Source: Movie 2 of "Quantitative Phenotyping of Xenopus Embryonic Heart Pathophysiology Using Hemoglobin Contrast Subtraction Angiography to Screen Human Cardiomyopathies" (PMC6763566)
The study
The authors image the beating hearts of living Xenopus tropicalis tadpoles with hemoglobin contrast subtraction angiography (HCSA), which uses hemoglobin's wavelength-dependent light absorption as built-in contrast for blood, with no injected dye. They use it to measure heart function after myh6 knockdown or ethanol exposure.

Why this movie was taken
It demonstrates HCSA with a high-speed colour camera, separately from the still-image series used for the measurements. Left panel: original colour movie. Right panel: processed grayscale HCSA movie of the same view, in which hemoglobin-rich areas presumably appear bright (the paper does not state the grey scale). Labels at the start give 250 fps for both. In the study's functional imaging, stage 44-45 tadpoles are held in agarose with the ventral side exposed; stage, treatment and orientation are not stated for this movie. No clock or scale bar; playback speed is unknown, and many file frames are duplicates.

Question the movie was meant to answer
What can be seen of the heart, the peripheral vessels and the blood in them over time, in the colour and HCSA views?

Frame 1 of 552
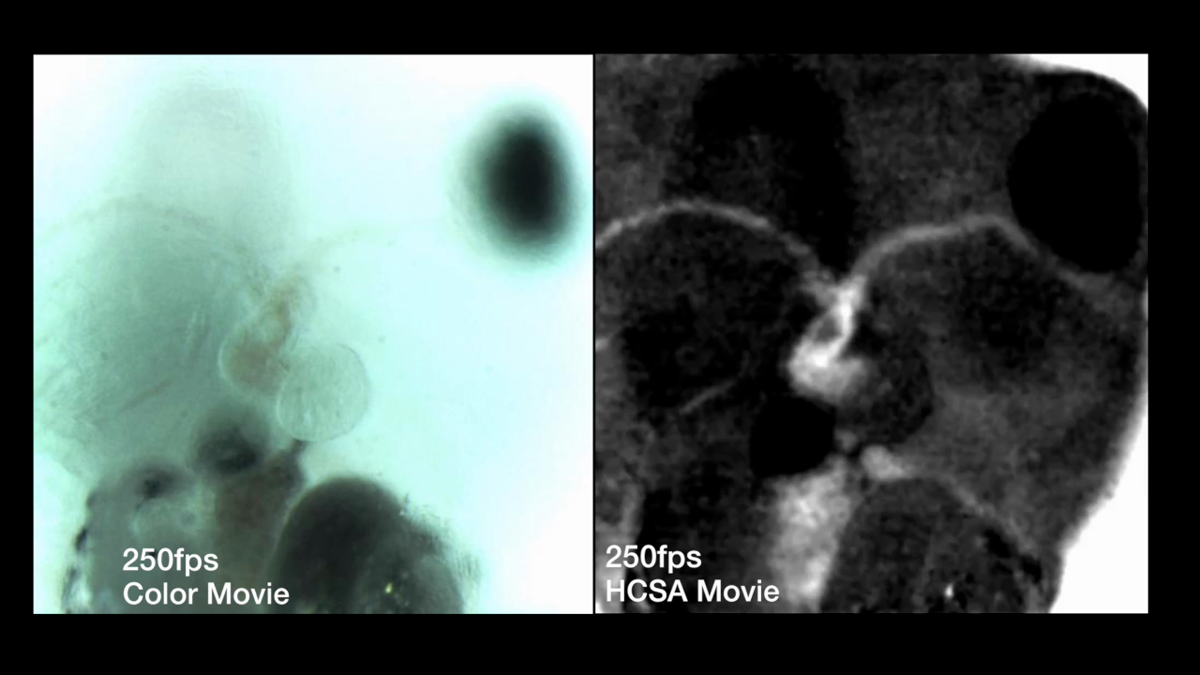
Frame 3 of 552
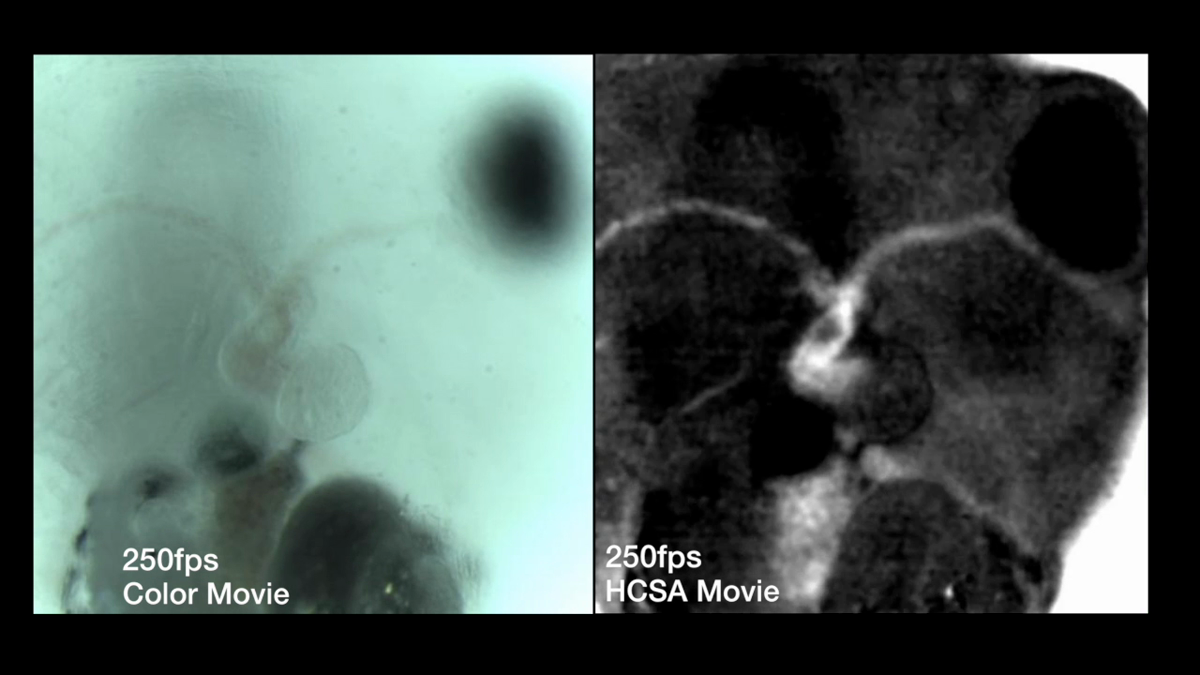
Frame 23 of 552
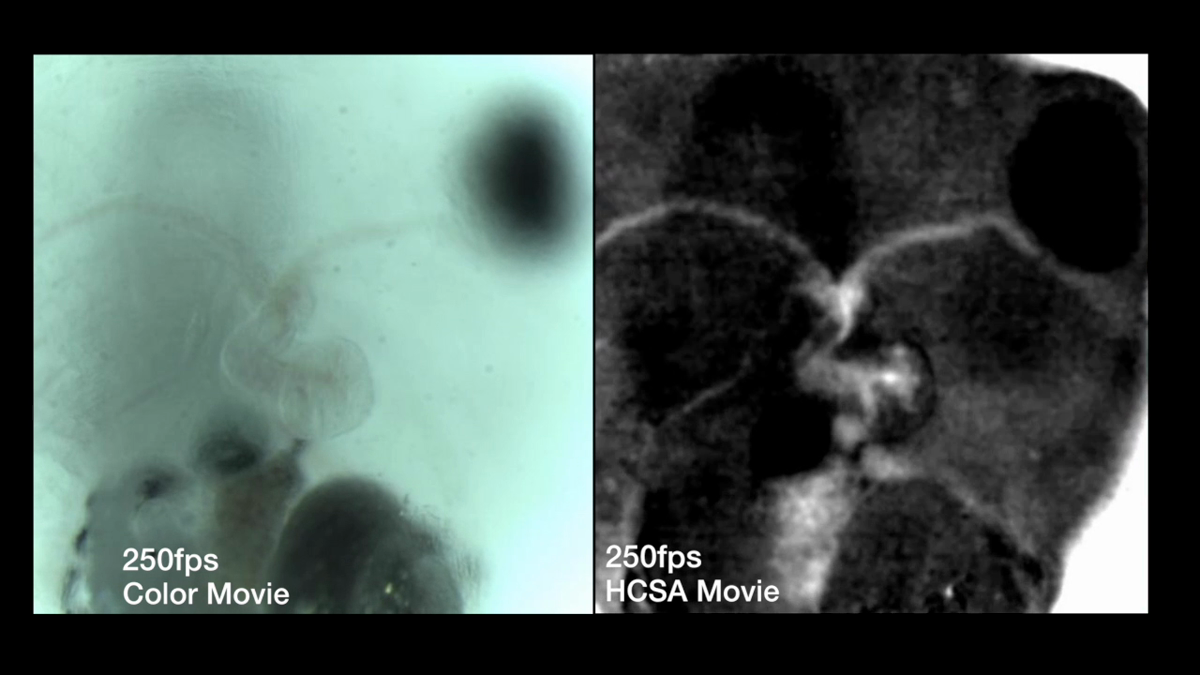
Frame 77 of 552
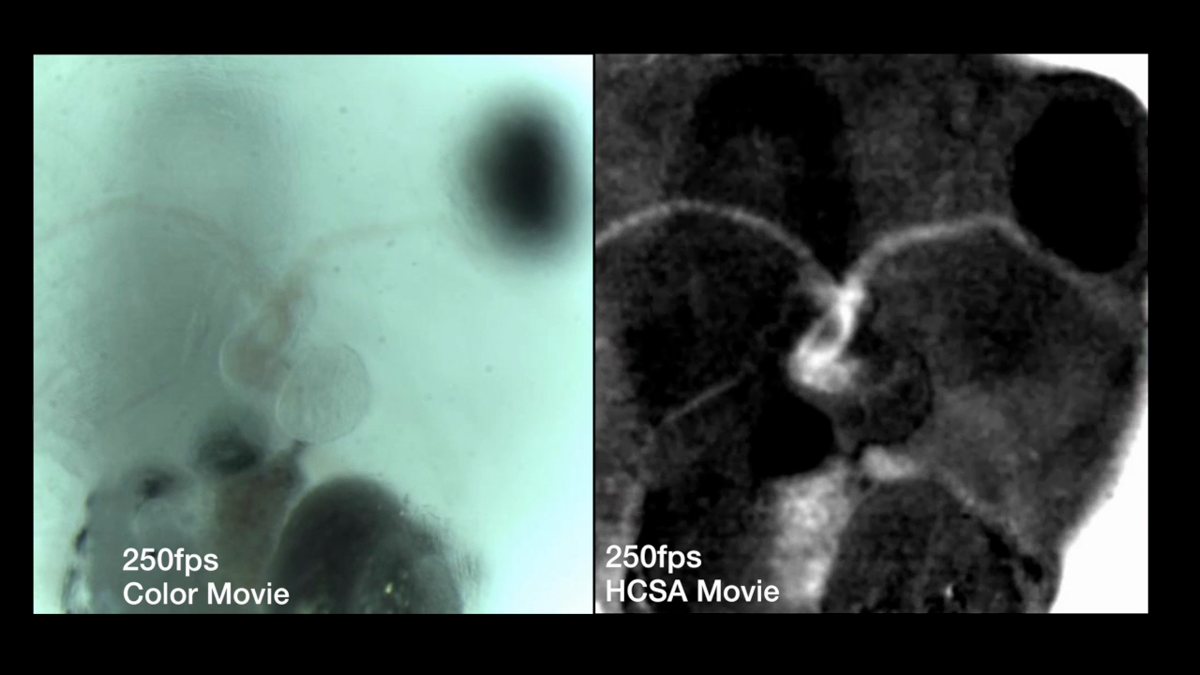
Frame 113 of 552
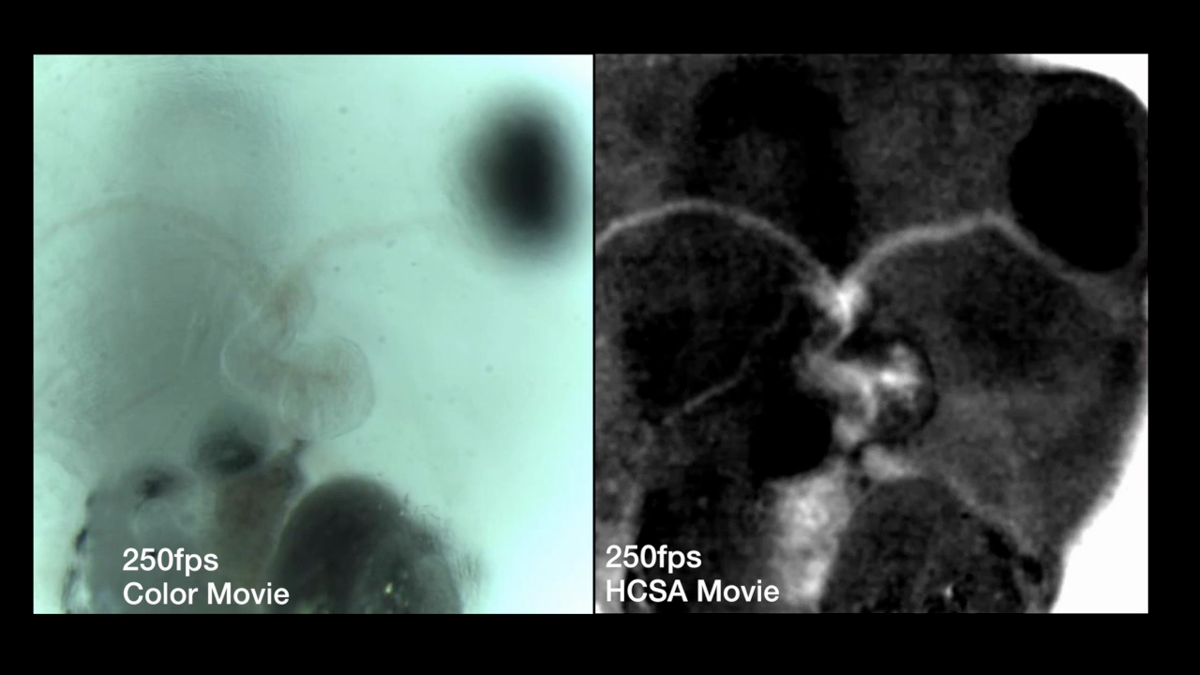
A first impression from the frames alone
The ventricle takes in almost no blood while a full pool waits beside it, then fills in one late surge. Frames: after each ejection the ventricle stays dark (77-95, 167-189, 252-283, 441-456, 523-551) with a bright, broad pool against it. Only a faint haze enters shortly before the surge (378, 551), then most blood arrives within about 14 of 90 frames (notes). A second hold follows while the ventricle is full (32-48, 126-142, 299-315, 393-409). There is no large early passive phase, and the long rest comes after filling as well as before it. Knowledge: embryonic hearts commonly depend on atrial contraction for filling because their ventricles are stiff. Inference: this tadpole's filling is probably almost wholly atrial, which would make it sensitive to atrial or conduction defects. That is relevant to myh6 knockdown, since myh6 is strongly atrial in many vertebrate embryos. A ventricle still contracted is the main alternative.

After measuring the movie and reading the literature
Tadpole ventricle fills in one late surge
In one beating tadpole heart the ventricle stays almost blood-free after each ejection and then takes in about nine tenths of its blood in one short burst, but part of the bright blood beside it has probably just been pushed out rather than waiting to enter.

The tests that would prove an atrial cause (block, ECG, pressure or calcium) cannot be run here, so this report separates a measured filling curve from an inferred mechanism.

In this one tadpole the ventricle fills once per beat, late and fast, in 6 of 6 beats, with a period of 90 file frames. In all 5 beats with a full baseline, only 5-7% of the HCSA swing is present 12 frames before half-fill; the separate colour panel gives 3-7%. The 15-85% rise takes 9-12 frames. The ventricle then stays above 90% full for 18-21 frames, 6 of 6. Static tissue is flat and frames are not repeated.

The wall is less tidy. On six apical and side rays it stays near minimum until 10 frames before half-fill, in 30 of 30 ray-beats. But the upper wall starts outward some 20 frames before, covering about 2 of 13 px by 10 frames before, in 5 of 5 beats, while the lower wall moves inward by 1-2 px. That looks like a shift or shape change, yet slight early relaxation is not excluded. Whether the dark hold is contraction or a relaxed stiff ventricle cannot be told.

The 'full pool waiting' needs correcting. The paper labels that position the outflow tract, full at end-systole. Here it half-fills within one frame of the ventricle half-emptying, 6 of 6, and its right limb still holds 23-38% of its swing after the ventricle has refilled. The base gap brightens 1-3 frames before the ventricle half-fills, 6 of 6, so atrium probably lies in the same projection.

Backflow is unlikely, not excluded. In the single first dye pass of Video_1 the ventricle fills long before the arches darken; a small earlier signal in the crescent region is best read as atrium behind it. That movie has an abrupt rise in 7 of 7 beats but a low early share in only 3; the other four read 25-47%.

The best explanation is ordinary, mainly late atrial-type filling, about 80% likely. The source paper, read in full with Figures 1, 2 and Supplemental Figure 1, never plots the filling course. The nearest paper opened shows atrial-only filling in masu salmon with ECG and pressure; what remains is one Xenopus example without proof of cause. The myh6 link is weak, because in X. tropicalis its loss stops the whole heart.

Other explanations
1. Relaxed, stiff ventricle needing the atrial kick (first reader). For: low early filling; the upper wall starts outward about 20 frames before half-fill, 5 of 5 beats, which could be relaxation. Against: 30 of 30 apical/side ray-beats stay near minimum until 10 frames before, and the lower wall moves inward. About even with persisting contraction.
2. Backflow from the outflow tract. For: the pool empties as the ventricle fills (half-fall 0-1 frames from half-fill, 6 of 6), projected continuity at frames 109-113. In Video_1 the crescent region darkened slightly near frame 243, before the ventricle. Against: in that single first dye pass the arches stay at baseline until about frame 315, so the early signal is most simply atrium lying behind the crescent; a sealing spiral valve is described (PMC5307353). About 8%.
3. Heart rate fuses early and late filling. For: 0.36 s per cycle (about 167/min) if each file frame is one 250-fps frame, against 110-140/min in PMC5307353; rate is linked to one- or two-phase inflow in trout, and in cherry salmon a second phase appears when R-R lengthens. Against: a low plateau separates ejection from filling; playback timing uncertain. About 25%, compatible with the best explanation.
4. Display or processing artefact. Against: colour panel gives the same curve, 5 of 5 beats. Below 3%.
5. Early filling with blood too thin to see. For: upper-wall motion. Against: the other six rays and inward lower wall. About 10%.

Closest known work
Nearest: PMC9635730 (opened), masu salmon: single inflow wave just after the P wave, with an atrioventricular pressure gradient only in atrial systole. Same kind of late filling, with the pressure and ECG evidence missing here; differs in species, stage and method. Left as new: a label-free blood curve with a low early share in one Xenopus tadpole, without proof of cause.
PMC5307353 (opened), X. tropicalis OCT: AV-valve excursion during left atrial contraction, spiral valve sealing in diastole, outflow tract empty in ventricular diastole. In the passages read, no early/late filling fraction. Its 'empty in diastole' differs from the outflow region here staying bright through the ventricle's dark hold, unless that hold is still systole.
PMC2786259 (opened), muzak: loss of myh6 stops the X. tropicalis heart, and myh6 is likely the principal cardiac MHC in tadpoles, so knockdown is not an atrial-specific test.
PMC6558913 (abstract only): conventional vertebrate MYH6 in inflow, MYH7 in outflow segments.
Atrial dependence of embryonic filling is established knowledge; ten searches returned no open Xenopus paper measuring it.

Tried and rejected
- Whole-array calculation ran out of memory.
- First outline tracker jumped between layers; the path-constrained ones failed on upper rays. A gradient tracker followed -60 and -45 and showed early outward motion that I had missed; the earlier flat statement of no wall movement is withdrawn.
- Separating atrium from outflow tract by pixel timing gave overlapping compartments.
- Later Video_1 beats are probably contaminated by dye build-up, but are reported as contrary because this was not proved.
- Milliseconds kept conditional: playback speed not stated.

